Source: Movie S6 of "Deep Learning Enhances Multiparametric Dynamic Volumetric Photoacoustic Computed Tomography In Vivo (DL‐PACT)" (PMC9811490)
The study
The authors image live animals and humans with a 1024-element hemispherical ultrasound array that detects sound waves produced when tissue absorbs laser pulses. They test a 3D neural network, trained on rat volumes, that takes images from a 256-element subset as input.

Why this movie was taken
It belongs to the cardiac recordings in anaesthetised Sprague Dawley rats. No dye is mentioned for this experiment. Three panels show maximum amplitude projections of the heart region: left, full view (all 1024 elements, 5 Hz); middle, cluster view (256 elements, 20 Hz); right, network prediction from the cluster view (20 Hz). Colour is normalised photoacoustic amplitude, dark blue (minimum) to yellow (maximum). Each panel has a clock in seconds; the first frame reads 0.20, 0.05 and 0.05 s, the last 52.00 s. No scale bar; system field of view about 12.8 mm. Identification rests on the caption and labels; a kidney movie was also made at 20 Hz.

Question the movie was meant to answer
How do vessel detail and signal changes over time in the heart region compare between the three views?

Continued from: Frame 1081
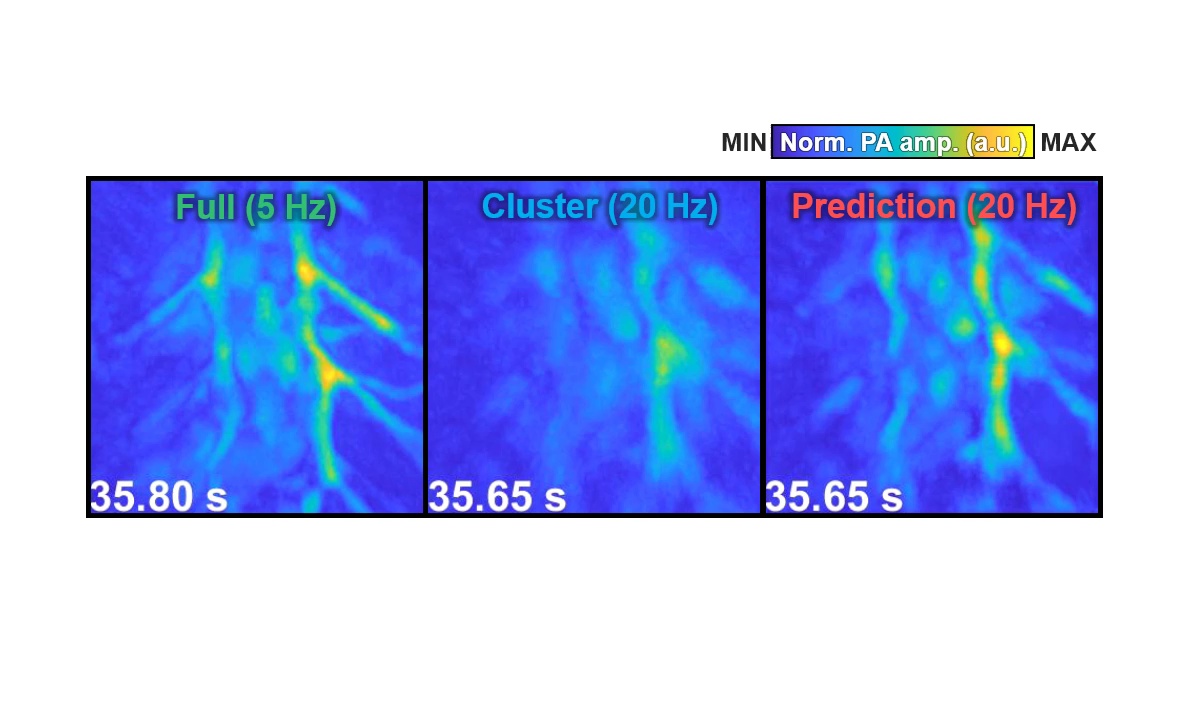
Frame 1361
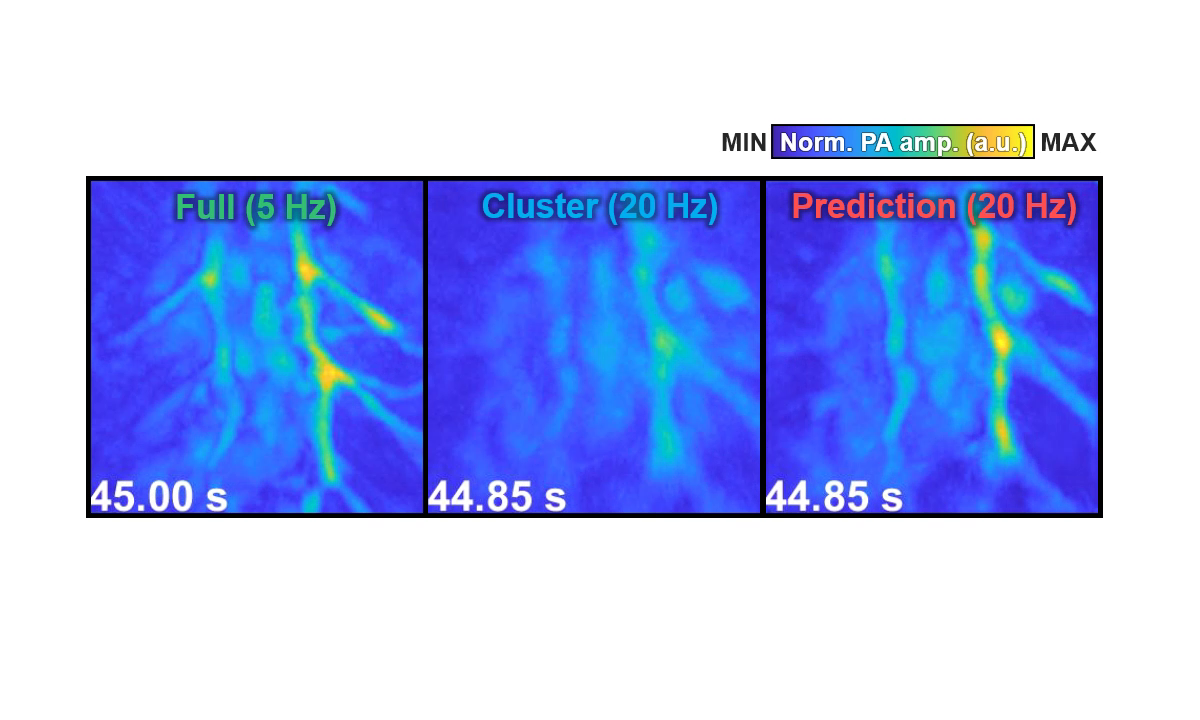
The rat is still breathing slowly and regularly, and its chest-wall vessels keep their course, branching and approximate filling. In the prediction, the stronger trunk's junctions are displaced at 43.30 to 43.50 s, rest from 43.70 to 44.65 s and shift again at 44.85 s. That fits six breaths since 35.65 s, about 1.53 s each or 39 per minute.

The trunks reach nearly the same displaced position at 35.65 and 44.85 s, yet the deeper signal differs: the spots between the trunks have blurred together, and a rounded patch stands out beside the stronger trunk, between its branches. The cluster input shows this patch too, so the network did not invent it. These samples are 184 apart, so a four-subset rotation would return to the same subset. Following the 5.9-per-second rhythm through the rests places the two moments roughly a quarter of a beat apart, so a different cardiac phase is the likely cause, though small depth changes remain possible. During rests, patches between the trunks brighten as those beside the stronger trunk dim, as pulsing tissue would do and a change in laser strength would not.

The full view now returns about 1.3 s later, extending the lag.

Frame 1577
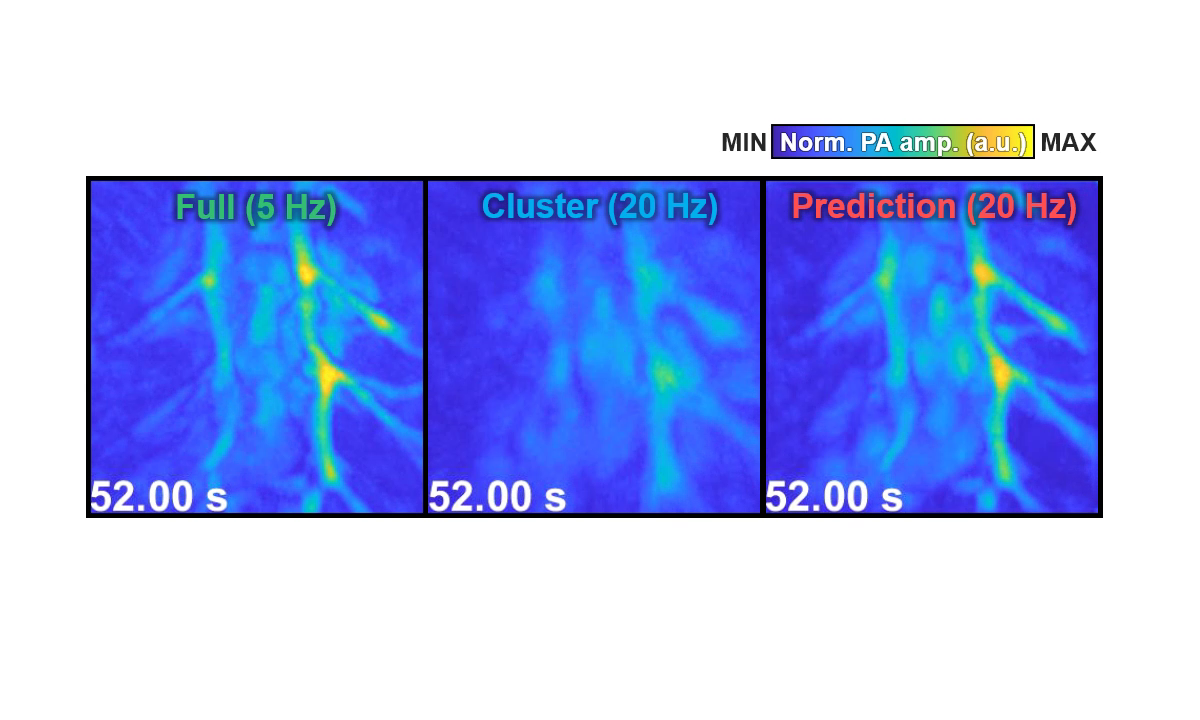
The rat ends the recording still breathing at about 39 breaths per minute, with its chest-wall vessels unchanged in course and no clear lasting change in filling. In the prediction, the stronger trunk's junctions rest through 50.80 s, are displaced at 51.00 to 51.20 s and return by 51.40 s. That fits four breaths since 44.85 s, about 1.54 s each. The full view now shifts at nearly the same time, probably because its lag has grown to almost one whole breath, so the close match at 52.00 s need not show the same breath.

The heart very probably beats on at about 5.9 per second, or 353 per minute. During rest, the main junction in the cluster input dims at 50.50 s, recovers by 50.70 s and dims again at 50.80 s. It is similarly bright at 50.40 and 51.60 s and similarly dim at 50.80 and 52.00 s, with the deeper spots also largely recurring. These matches are 1.2 s apart, about seven beats, and fall at different breath phases, so this second rhythm is independent of breathing.

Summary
Blood in this living rat's chest absorbs the laser pulse and emits ultrasound, probably mainly through haemoglobin. Two parallel trunks give off oblique branches and keep their course and approximate filling from 0.05 to 52.00 s. They are possibly the internal thoracic vessels, which similar dye-free rat chest images also show with intercostal branches [PMC9807634].

Breathing is the dominant motion. In the prediction, the trunks rest until 1.40 s, slide along their length by 1.50 s and later return as a unit, moving about 1.2 mm if the panel spans the 12.8 mm field. After the opening shift there are 33 more, evenly spaced by 1.54 s, or 39 breaths per minute. Each brief shift is followed by a rest of about a second.

A second rhythm runs beneath. During rests, the deeper patches between and beside the trunks rise and fall 5.84 to 5.90 times per second, about 350 per minute, while the trunks stay still. The rate suits an anaesthetised rat heart, and patches on the two sides of the stronger trunk swing in opposition, so this is very probably the heartbeat. Which chamber or wall moves cannot be told from a projection.

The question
The movie answers this largely, though not moment by moment. At rest (1.20, 52.00 s) the full view shows continuous trunks and fine branches, the cluster view is faint and blurred, and the prediction restores most of the full view's anatomy. In displaced phases (11.00, 35.65 s) the prediction beads the stronger trunk and loses branches, notably the weaker trunk's oblique branch, which sharp displaced full volumes (10.00 s) keep. The full view has its own fault: it smears while the chest is moving (0.40 s).

For signal over time, the prediction follows the cluster's breathing shift and its heartbeat rhythm, which also appears in the cluster input and is not locked to detector subsets. Sampling at 5 Hz cannot follow single beats; the full view's patches change with an apparent slow rhythm of 0.76 per second, consistent with aliasing of about 5.76 beats per second. Its breathing lag grows from about 0.4 s to nearly one breath, so the panels cannot be compared volume by volume.

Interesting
1. Breathing and heartbeat are both about 2% slower in the full view than in the prediction. Separate recordings of the same rat would explain this, and the paper's kidney movie does label its 20 Hz and 5 Hz rows as separate injections. A clock scaled slightly wrongly is the alternative. The rates are well measured, though the full view's heart rate assumes aliasing; acquisition time stamps would decide.

2. The full view's deeper patches look alike at 0.20, 1.20 and 52.00 s, but form an opposite pattern at 11.00 and 35.80 s, although the trunks rest each time. These groups fall at clearly different phases of the full view's own slow rhythm, so different cardiac phases are likely. Sorting volumes by simultaneous ECG would test this and could show which part of the heart each patch belongs to.

3. The cluster's main junction pulses about twice as strongly as the same junction in the full view or prediction. Deeper pulsing signal blurred into the vessel is a likely cause; true vessel pulsation is another. Confidence is moderate. Comparing depth slices instead of projections would separate them.

